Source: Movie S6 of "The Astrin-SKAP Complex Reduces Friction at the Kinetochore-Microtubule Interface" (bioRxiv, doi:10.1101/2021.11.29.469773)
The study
The authors deplete SKAP, a kinetochore protein, by siRNA in human Rpe1 cells, film metaphase chromosome movements, and use laser ablation to test what mechanical role the complex has where kinetochores attach to spindle microtubules.

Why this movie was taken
It shows the kinetochore ablation experiment in a SKAP-depleted metaphase cell; a separate movie shows the control. A laser destroys one kinetochore of a sister pair so that the remaining sister can be followed on its own. GFP-CenpA marks kinetochores and centrin1-GFP marks centrioles (used as spindle pole markers); both appear in the same grey channel, and microtubules are not labelled. Single panel, spinning disk confocal, 171 by 171 pixels, 73 frames. The printed clock is in seconds, from -30 to 201, with ablation at time 0 (yellow arrow); frames are 6 s apart before ablation and 3 s apart after. A purple arrow is another author annotation. Scale bar 10 µm.

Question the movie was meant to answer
Without SKAP, how does the remaining sister kinetochore behave after its partner is ablated, relative to the spindle poles?

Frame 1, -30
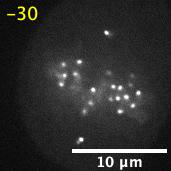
This is a metaphase spindle in a human Rpe1 cell, reduced to its kinetochores and poles. Each chromosome carries two sister kinetochores, built on CenpA chromatin and facing opposite poles. In human cells, each holds a bundle of roughly ten or more microtubules whose tips grow and shrink. As one sister is pulled poleward by shrinking tips, its partner trails on growing ones, and the stretched centromere between them carries the load. Kinetochores must therefore grip the tips firmly yet slide over them, and the Astrin-SKAP complex sits at that interface.

The cell has been depleted of SKAP, and the laser will soon destroy one sister. The survivor will lose its opposing pull, so its movement should reflect its own microtubule attachment plus drag and polar ejection forces on the chromosome.

For now the spindle is bipolar and no cut has been made. Centrin1-GFP marks two poles about 11.5 µm apart, each probably showing its centriole pair, a bright spot with a dimmer neighbour. The GFP-CenpA spots form a broad band between them, roughly across the spindle axis, so chromosomes can still align with SKAP depleted. About twenty are visible, far fewer than the 92 expected, because this is one optical section.

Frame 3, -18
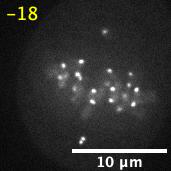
The spindle still carries its load through intact sister pairs, and it holds its length, with the poles staying about 11.6 µm apart. Several GFP-CenpA spots now lie two by two along the spindle axis, 1.1 to 1.6 µm apart. These are probably bioriented sisters, though their pairing is inferred from geometry.

One likely pair at the edge of the plate, far from the spindle axis, steps toward the farther pole from the scale bar: its leading spot moves about 0.3 to 0.4 µm in 12 s, its partner less. This fits linked sisters moving together, with one probably on shrinking tips and the other on growing ones. A likely pair near the plate centre instead closes from about 1.4 to 1.1 µm, perhaps as its centromere relaxes, although tilt could shorten the apparent gap.

One pole dims while both centrioles become clear at the other, so the spindle has probably tilted or the focus has shifted. Kinetochores that brighten or fade have therefore probably changed depth, not gained or lost CenpA.

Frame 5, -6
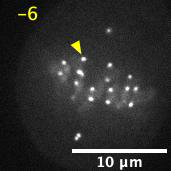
The whole spindle is turning while individual chromosomes still oscillate within it. The line between the centrin1-GFP poles swings by about 4 to 5 degrees in 12 s but keeps its length near 11.7 µm, and much of the plate turns with it. Spindle rotation may reflect astral microtubules pulling from the cortex. Small shifts at the plate edge, including the step I described earlier, may therefore partly be rotation.

One likely pair moves beyond this, toward the pole farther from the scale bar: its leading kinetochore gains about 0.5 µm and its partner about 0.3 µm, so the gap widens from roughly 1.4 to 1.6 µm. A neighbouring pair drifts the other way, so sister pairs still move independently without SKAP.

The yellow arrow picks out the target, still intact and facing that farther pole. Its probable sister lies about 1.4 to 1.5 µm away in two overlapping spots, suggesting a steadily stretched centromere. Once cut, the survivor should lose that opposing pull.

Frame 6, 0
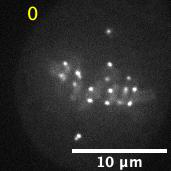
The sister pair has lost one of its two kinetochores, so the survivor should no longer feel an opposing pull. The targeted GFP-CenpA spot is gone within this 6 s step, while kinetochores less than 2 µm away stay bright and the poles remain about 11.5 µm apart, so the damage looks local and the spindle intact. Loss of GFP alone could also be bleaching; whether the survivor now moves differently will help decide.

The probable sister is one of the two overlapping spots just below the cut. The brighter shifts about 0.25 µm, mostly sideways, much like the neighbouring kinetochore, so this is probably shared motion. Its dimmer companion moves about 0.4 µm, partly toward the pole nearer the scale bar, which may hint at early release, but the overlap makes this uncertain. No clear poleward run has begun. Meanwhile, an intact pair nearby widens slightly, from about 1.1 to 1.2 µm, so its centromere still appears to be under tension.

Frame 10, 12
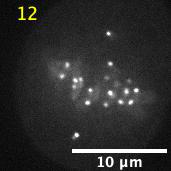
The surviving sister has probably started moving toward its own pole, now that nothing pulls it the other way. The brighter of the two overlapping GFP-CenpA spots moves about 0.8 µm in 12 s, and its distance to the pole nearer the scale bar falls from roughly 6.6 to 5.8 µm. Most of this comes in the first 6 s, at about 0.1 µm/s, before it slows. The quick start may include recoil of the released attachment, followed by slower movement on shrinking microtubule tips as the chromosome arms add drag; this is a guess with microtubules unlabelled.

The dimmer companion moves only about 0.3 µm overall and separates sideways, so the brighter spot, not the dimmer one I suggested at clock 0, is the better candidate. A sustained poleward shift favours real damage over bleaching. Nearby intact kinetochores shift up to about 0.3 µm, so some of the motion may be shared, but one nearby pair still widens from about 1.2 to 1.4 µm and the poles stay roughly 11.2 µm apart. SKAP-depleted attachments can therefore still support poleward motion; whether it is slower needs the control.

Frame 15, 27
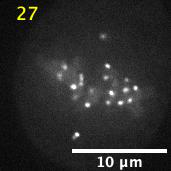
The surviving sister keeps moving toward its own pole, as expected if its attachment is holding shrinking microtubule tips with no partner pulling back. Its distance to the pole nearer the scale bar falls from about 5.8 to 5.0 µm, averaging roughly 0.05 µm/s. That is slower than its first jump, and it goes in small steps with a brief stall near 21 s. Even without SKAP, the kinetochore therefore stays coupled to the spindle and carries its chromosome's load, though depolymerization is inferred.

Two things make the net movement uncertain. The survivor merges by 27 s with a neighbouring GFP-CenpA spot that had barely moved, which may exaggerate the last step. The far pole also fades and the projected spindle shortens from about 11.2 to 10.7 µm, suggesting tilt. A nearby intact kinetochore approaches the same pole by only 0.3 µm, while its likely pair still spans 1.4 to 1.6 µm, so the survivor probably outruns the shared drift. Its former companion stays near the plate, supporting my choice of the brighter spot.

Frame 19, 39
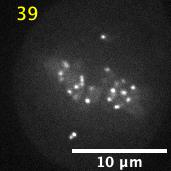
The surviving sister probably takes another poleward step and then pauses, so its attachment still holds but does not pull it in at a steady rate. The merged GFP-CenpA spot resolves into two by 30 s, and the one I take as the survivor goes from about 5.0 to 4.6 µm from its pole by 33 s, then stays near 4.5 µm. The other remains about 5.0 µm away, so the merger was probably two kinetochores overlapping as one passed the other. Their identities could have swapped, in which case the survivor has stalled since 27 s.

The spindle stays near 10.7 µm, and a nearby likely intact pair moves about 0.3 µm the opposite way, so shared drift does not explain the step. The pause may mean its microtubule tips have switched toward growth, or that polar ejection forces and drag on the chromosome arms now balance the pull; unlabelled microtubules cannot separate these.

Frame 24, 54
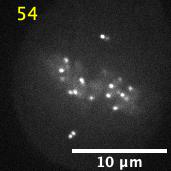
The kinetochore I have followed as the survivor has probably stalled. It stays attached near the plate edge but is no longer being drawn in. It sits about 4.3 to 4.4 µm from its pole from 42 s onward, and part of the small drop from 4.5 µm comes from the pole itself shifting.

Its neighbour instead moves poleward at about 0.05 µm/s, from roughly 5.0 to 4.3 µm, until the two lie side by side. Some intact kinetochores shift 0.3 to 0.4 µm the opposite way and the spindle stays about 10.7 µm long, so shared drift does not explain it. The neighbour may lead an intact pair, since a possible sister follows more slowly and their gap widens from about 1.2 to 1.4 µm. Its speed also matches the survivor's earlier run, however, so the identity swap I raised is now more plausible. Either candidate remains over 4 µm from the pole, possibly because polar ejection forces oppose the pull.

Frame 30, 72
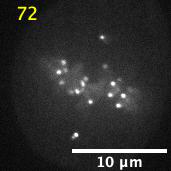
The kinetochore I followed as the survivor is still not being drawn in, and between 57 and 66 s it probably slips back a little. Its distance to its pole rises from about 4.35 to 4.6 µm, then stays near 4.55 µm. The near pole shifts about 0.3 µm, but the far pole moves the same way and the survivor also comes about 0.25 µm closer to it, so relative to the spindle this is a small away-from-pole movement rather than pole drift alone. Its attachment may briefly be on growing tips, or yielding to polar ejection forces. Its GFP-CenpA spot has also dimmed, probably by leaving the focal plane, so the size of the slip is uncertain.

Its brighter neighbour has stopped advancing too and slips back by a similar 0.2 to 0.25 µm. The neighbour's possible sister closes in, narrowing their gap from about 1.4 to 1.0 µm, as a stretched centromere would when the leading kinetochore gives way and the trailing one catches up. That favours an intact pair and weakens the identity swap, although a second spot emerging beside this sister blurs the assignment.

Elsewhere, one kinetochore approaches the near pole steadily by about 0.35 µm and another approaches the far pole by about 0.6 µm. Pole separation stays near 10.6 µm, so SKAP-depleted attachments still move chromosomes while the spindle slowly turns.

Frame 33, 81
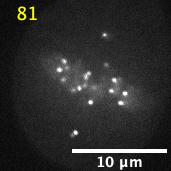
The surviving sister's stall continues, while the pair beside it shows what a partner adds. The dim GFP-CenpA spot I follow as the survivor stays about 4.5 µm from its pole. It shifts by about 0.3 µm in the cell, but both poles shift similarly, so it is riding along with the spindle and its attachment has probably neither resumed pulling nor let go.

The neighbouring likely pair changes direction. The sister that had been trailing now gains about 0.5 µm toward the far pole, and its partner follows by 0.1 to 0.2 µm, so their gap reopens from about 1.0 to 1.35 µm. This fits the ordinary oscillation of bioriented sisters, with the leader probably now on shrinking tips, and further weakens the identity swap, although crowded spots still blur the pairing. Two other likely pairs hold about 1.1 to 1.2 µm apart, and the spindle stays near 10.7 µm, so SKAP-depleted attachments still maintain bioriented chromosomes.

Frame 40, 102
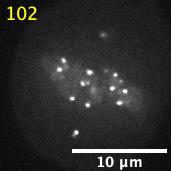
The surviving sister's stall ends and it is being pulled toward its pole again, so its attachment without SKAP had paused, not failed. Its GFP-CenpA spot stays about 4.5 µm from the pole until 84 to 87 s, then closes to 3.6 µm by 102 s. At about 0.055 µm/s, this resembles its earlier run. The microtubule tips have probably switched back to shrinking, pulling the chromosome against rising polar ejection forces. The spot also brightens, so it has returned toward focus.

Its neighbour moves about 0.5 µm the other way, opening their separation from roughly 0.65 to 1.9 µm. It stays about 1.4 to 1.5 µm from its likely sister, which also moves toward the far pole. That strongly favours an intact pair and my original survivor.

One intact-looking kinetochore also approaches the near pole, by about 0.45 µm, but others move toward the far pole and the spindle stays near 10.7 µm, so shared drift cannot explain the run.

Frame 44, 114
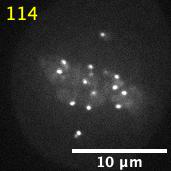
The surviving sister keeps being drawn toward its pole, now more slowly: its GFP-CenpA spot closes from about 3.6 to 3.2 µm, with almost no gain in the first 3 s and then roughly 0.04 µm/s. Its attachment is probably still following shrinking microtubule tips, perhaps against stronger polar ejection forces on the chromosome arms nearer the pole. Part of the movement is shared, since the spindle is turning slightly and an intact-looking pair also advances about 0.25 µm, its sisters staying about 1.6 µm apart.

The survivor's former neighbour moves the opposite way, and their separation grows from about 1.9 to 2.6 µm. Its likely sister resolves into two spots; the brighter moves about 0.5 to 0.6 µm toward the far pole. If that is the true sister, its lead has stretched the centromere from about 1.4 to 1.7 µm, but overlap makes this uncertain. The poles stay about 10.7 µm apart, so spindle shortening cannot explain the survivor's advance.

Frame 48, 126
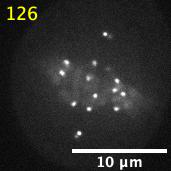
The surviving sister has probably paused again, this time nearer its pole, so the attachment without SKAP works in runs and stalls rather than pulling steadily. Its GFP-CenpA spot holds about 3.1 µm from the pole, against 3.2 µm before, with a slight dip near 120 s no larger than frame-to-frame flicker. It has not slid back either. The pull from its microtubule tips may now be balanced by polar ejection forces, or the tips may have stopped shrinking.

Its former neighbour keeps travelling toward the far pole, widening their separation from about 2.6 to 3.1 µm. The brighter likely sister moves by the same 0.5 µm, keeping their centromere near 1.7 µm, while the neighbour closes on the dim second spot. That makes the brighter spot the better sister. A pair at the opposite plate edge stretches from about 1.55 to 1.75 µm as its leader heads for the near pole, so the survivor's pause is not a general arrest of chromosome movement.

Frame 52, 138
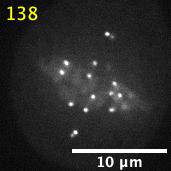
The surviving sister is still paused, holding on near its pole but gaining almost no ground. Its GFP-CenpA spot goes from about 3.1 to 3.0 µm from the pole, and the leading kinetochore of an intact-looking pair beside it closes by a similar amount, so this small drift is probably shared. The spindle also turns by about 3 degrees, carrying pole and survivor sideways together, as if the attachment still couples them. That paired leader already lies slightly nearer the pole, at about 2.6 µm, so losing its partner has not taken the survivor beyond the range of bioriented kinetochores. Polar ejection forces may be balancing the pull here.

The former neighbour's likely sister stops advancing toward the far pole. The neighbour catches up by 0.1 to 0.2 µm, and their gap narrows from about 1.7 to 1.5 µm. The centromere is probably relaxing, although the fading overlap with a dim spot may exaggerate the change. The poles remain about 10.8 µm apart.

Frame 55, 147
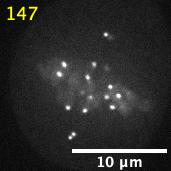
The surviving sister stays close to its pole and may be edging in again, enough to show that its attachment still holds without SKAP. The pole itself shifts about 0.3 µm outward and sideways; the survivor follows by nearly 0.5 µm, so their separation falls from about 3.0 to 2.85 µm. Much of that gain comes in the last 3 s, too little to call a new run. The leader of the intact-looking pair beside it instead falls behind, from about 2.6 to 2.75 µm, so the survivor's small gain is not simply shared drift.

The clearest change is at the opposite plate edge. The pair that had stretched now relaxes steadily, from about 1.75 to 1.35 µm, as its leader backs away from the near pole and its partner barely moves. That leader's microtubule tips have probably switched to growth, letting the centromere recoil. An adjacent pair travels together toward the near pole, so SKAP-depleted sisters still reverse and oscillate independently. The spindle measures about 11 µm.

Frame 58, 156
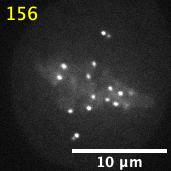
The surviving sister has probably resumed its approach to the pole, so the small gain I hesitated over at clock 147 looks real. It closes from about 2.85 to 2.65 µm, mostly after the first 3 s. At roughly 0.025 µm/s, that is about half its earlier speed, perhaps because polar ejection forces resist more strongly here. Its attachment still bears load without SKAP, probably on shrinking microtubule tips.

The leader of the intact-looking pair beside it does the opposite, retreating from about 2.75 to 3.1 µm while its sister barely moves, so their gap narrows from 1.5 to about 1.3 µm. Its tips have probably switched to growth, letting the centromere pull it back, a restoring pull the survivor lacks. The survivor now lies nearest the pole, though barely within the 2.6 µm that leader reached earlier.

The spindle turns about 3 degrees and stays near 11 µm long. At the opposite plate edge, one pair keeps relaxing while its neighbours advance together, so oscillation remains independent.

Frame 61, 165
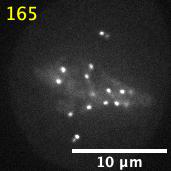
The surviving sister is still being drawn in, so its SKAP-depleted attachment keeps bearing load. It holds near 2.65 µm from its pole for 3 s, then closes to about 2.45 µm. That is roughly 0.03 µm/s, similar to the last interval. It is now slightly nearer the pole than the 2.6 µm reached by the neighbouring paired leader. The poles stay about 11.2 µm apart, so spindle shortening does not explain the gain.

That leader backs away further, from about 3.15 to 3.3 µm. Its sister moves toward the far pole and probably now pulls it, with the gap reopening from about 1.3 to 1.45 µm, though the sister's blurred signal makes this less certain.

At the opposite plate edge, the relaxed pair re-stretches from about 1.2 to 1.35 µm. Its far-pole sister now leads, completing the reversal, while the adjacent pair continues toward the near pole. Each chromosome with both sisters can thus be pulled back; the survivor shows no such return.

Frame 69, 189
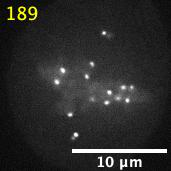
The surviving sister holds near its pole for about 20 s and then takes a short further step in. The authors' purple arrow at clock 168 points at this same kinetochore, supporting my identification; their legend uses it to mark a switch to away-from-pole movement near the pole. The projected distances show the approach halting but no lasting reversal. The survivor goes from 2.45 to 2.4 µm from its pole by 174 s and back to 2.5 µm at 183 s, a slip of about 0.1 µm that most kinetochores share along the spindle axis. By 189 s it is only 2.2 µm away. The near pole shifts toward it, but the survivor also moves inward and its distance from the far pole grows from about 9.05 to 9.3 µm, so this is probably a real poleward step relative to the spindle. Polar ejection forces or paused microtubule tips may explain the halt.

The former leader beside it keeps retreating, from about 3.3 to 4.1 µm, probably drawn by its sister toward the far pole. Both fade from focus, so their centromere stretch can no longer be judged.

At the opposite plate edge, the reversed pair now travels 0.4 to 0.5 µm toward the far pole, while an adjacent pair relaxes from about 1.35 to 1.1 µm. Near the plate centre, another stretches from about 1.15 to 1.4 µm, mostly after 180 s. Bioriented sisters therefore keep oscillating without SKAP, and the spindle holds near 11.1 µm.

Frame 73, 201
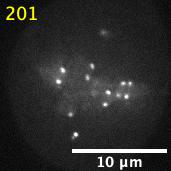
The surviving sister is still held close to its pole as the movie ends. Its short step continues to about 2.1 µm by 195 s, and its distance from the far pole rises to match. It then lies near 2.2 µm again at 201 s. As its spot dims at the end, like the far pole's, this last 0.1 µm could be a change of depth rather than the start of a return.

Paired chromosomes keep moving. At the opposite plate edge, two likely pairs advance 0.35 to 0.45 µm toward the far pole although the spindle axis barely turns and its length stays near 11.1 µm. The adjacent pair re-stretches from about 1.1 to 1.3 µm, while the central pair relaxes from 1.4 to 1.3 µm.

Across the movie, the survivor went from about 6.6 to 2.2 µm from its pole, in runs of roughly 0.05 µm/s separated by long stalls. Without SKAP, the interface therefore still supports net poleward movement, and no sustained return is visible. In the authors' control movie, the survivor goes from about 7.7 to 3.1 µm in some 63 s with no comparable long stall, then backs off to about 3.7 µm by 75 s. The slow, halting progress here thus fits a SKAP-depletion effect, perhaps through added friction or slower depolymerization at microtubule tips, but two single cells cannot establish it.

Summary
A metaphase chromosome is held by two sister kinetochores attached to opposite poles, so its movement reflects both attachments, drag and polar ejection forces. Here SKAP is depleted and one sister is destroyed. Before the cut (-30 to -6 s), chromosomes still align on a bipolar spindle and likely sister pairs move independently. At 0 s the targeted GFP-CenpA spot disappears while its neighbours and both poles remain. The probable survivor then moves toward its own pole, from about 6.6 µm to 4.5 µm by 39 s. It stalls until about 84-87 s, slipping back some 0.2 µm between 57 and 66 s, runs again to 3.2 µm by 114 s, pauses to about 138 s and creeps to about 2.45 µm by 165 s. It holds there until about 186 s, then takes a short step relative to both poles and ends near 2.2 µm. Intact pairs keep stretching, relaxing and reversing. Projected spindle length falls by about 0.8 µm in the first 30 s, probably partly tilt, against an approach of about 1.8 µm, and later stays between 10.6 and 11.2 µm, so shortening cannot explain the whole approach. The attachment probably stays coupled to microtubule tips that alternate between shrinking and pausing.

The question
Without SKAP, the remaining sister moves toward the pole it faces, slowly and in steps. It covers about 4.4 µm in 201 s, a mean near 0.02 µm/s, with runs near 0.05 µm/s (12-27 and 87-102 s) and long stalls (42-84 and about 165-186 s). The authors' purple arrow at 168 s marks a switch to away-from-pole movement; in projection the approach halts there, but the only retreat is about 0.1 µm (174-183 s), shared with other kinetochores, and no sustained return follows. The frames at 27, 81, 147 and 201 s show the progression.

In the authors' control movie, the survivor goes from about 7.7 to 3.1 µm in some 63 s (mean about 0.07 µm/s) with no comparable long stall, then backs off to about 3.7 µm by 75 s. The difference fits slower poleward movement without SKAP, but one cell of each kind cannot prove it. The survivor's identity was uncertain while spots overlapped at 27-81 s, and depth is unseen; the purple arrow supports the assignment.

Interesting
1. The survivor alternates runs and stalls while intact pairs keep moving. Its microtubule tips may switch state, or grip and ejection forces may balance intermittently. I am fairly sure of the first long stall and less sure of the later pauses. Many ablations in control and depleted cells, with tip markers such as EB3 and with Kid depleted to weaken ejection forces, would separate these.

2. Near its pole the survivor halts without a sustained retreat, whereas the control survivor backs off by about 0.6 µm and the intact leader beside the depleted survivor reaches about 2.6 µm from the pole, then retreats to 4.1 µm by 189 s. Without SKAP, a kinetochore may respond more weakly to ejection forces, or a sister's pull may help trigger reversal. Confidence is low, with one survivor each and a short movie; longer tracking after ablation would test this.

3. Likely pairs cycle their centromere stretch without SKAP: one relaxes from about 1.75 to 1.2 µm (126 to about 156 s), then re-stretches as it reverses. Force reversal thus seems possible without SKAP. Confidence is moderate, since tilt can mimic stretch; three-dimensional tracking with quantified SKAP depletion would test it.

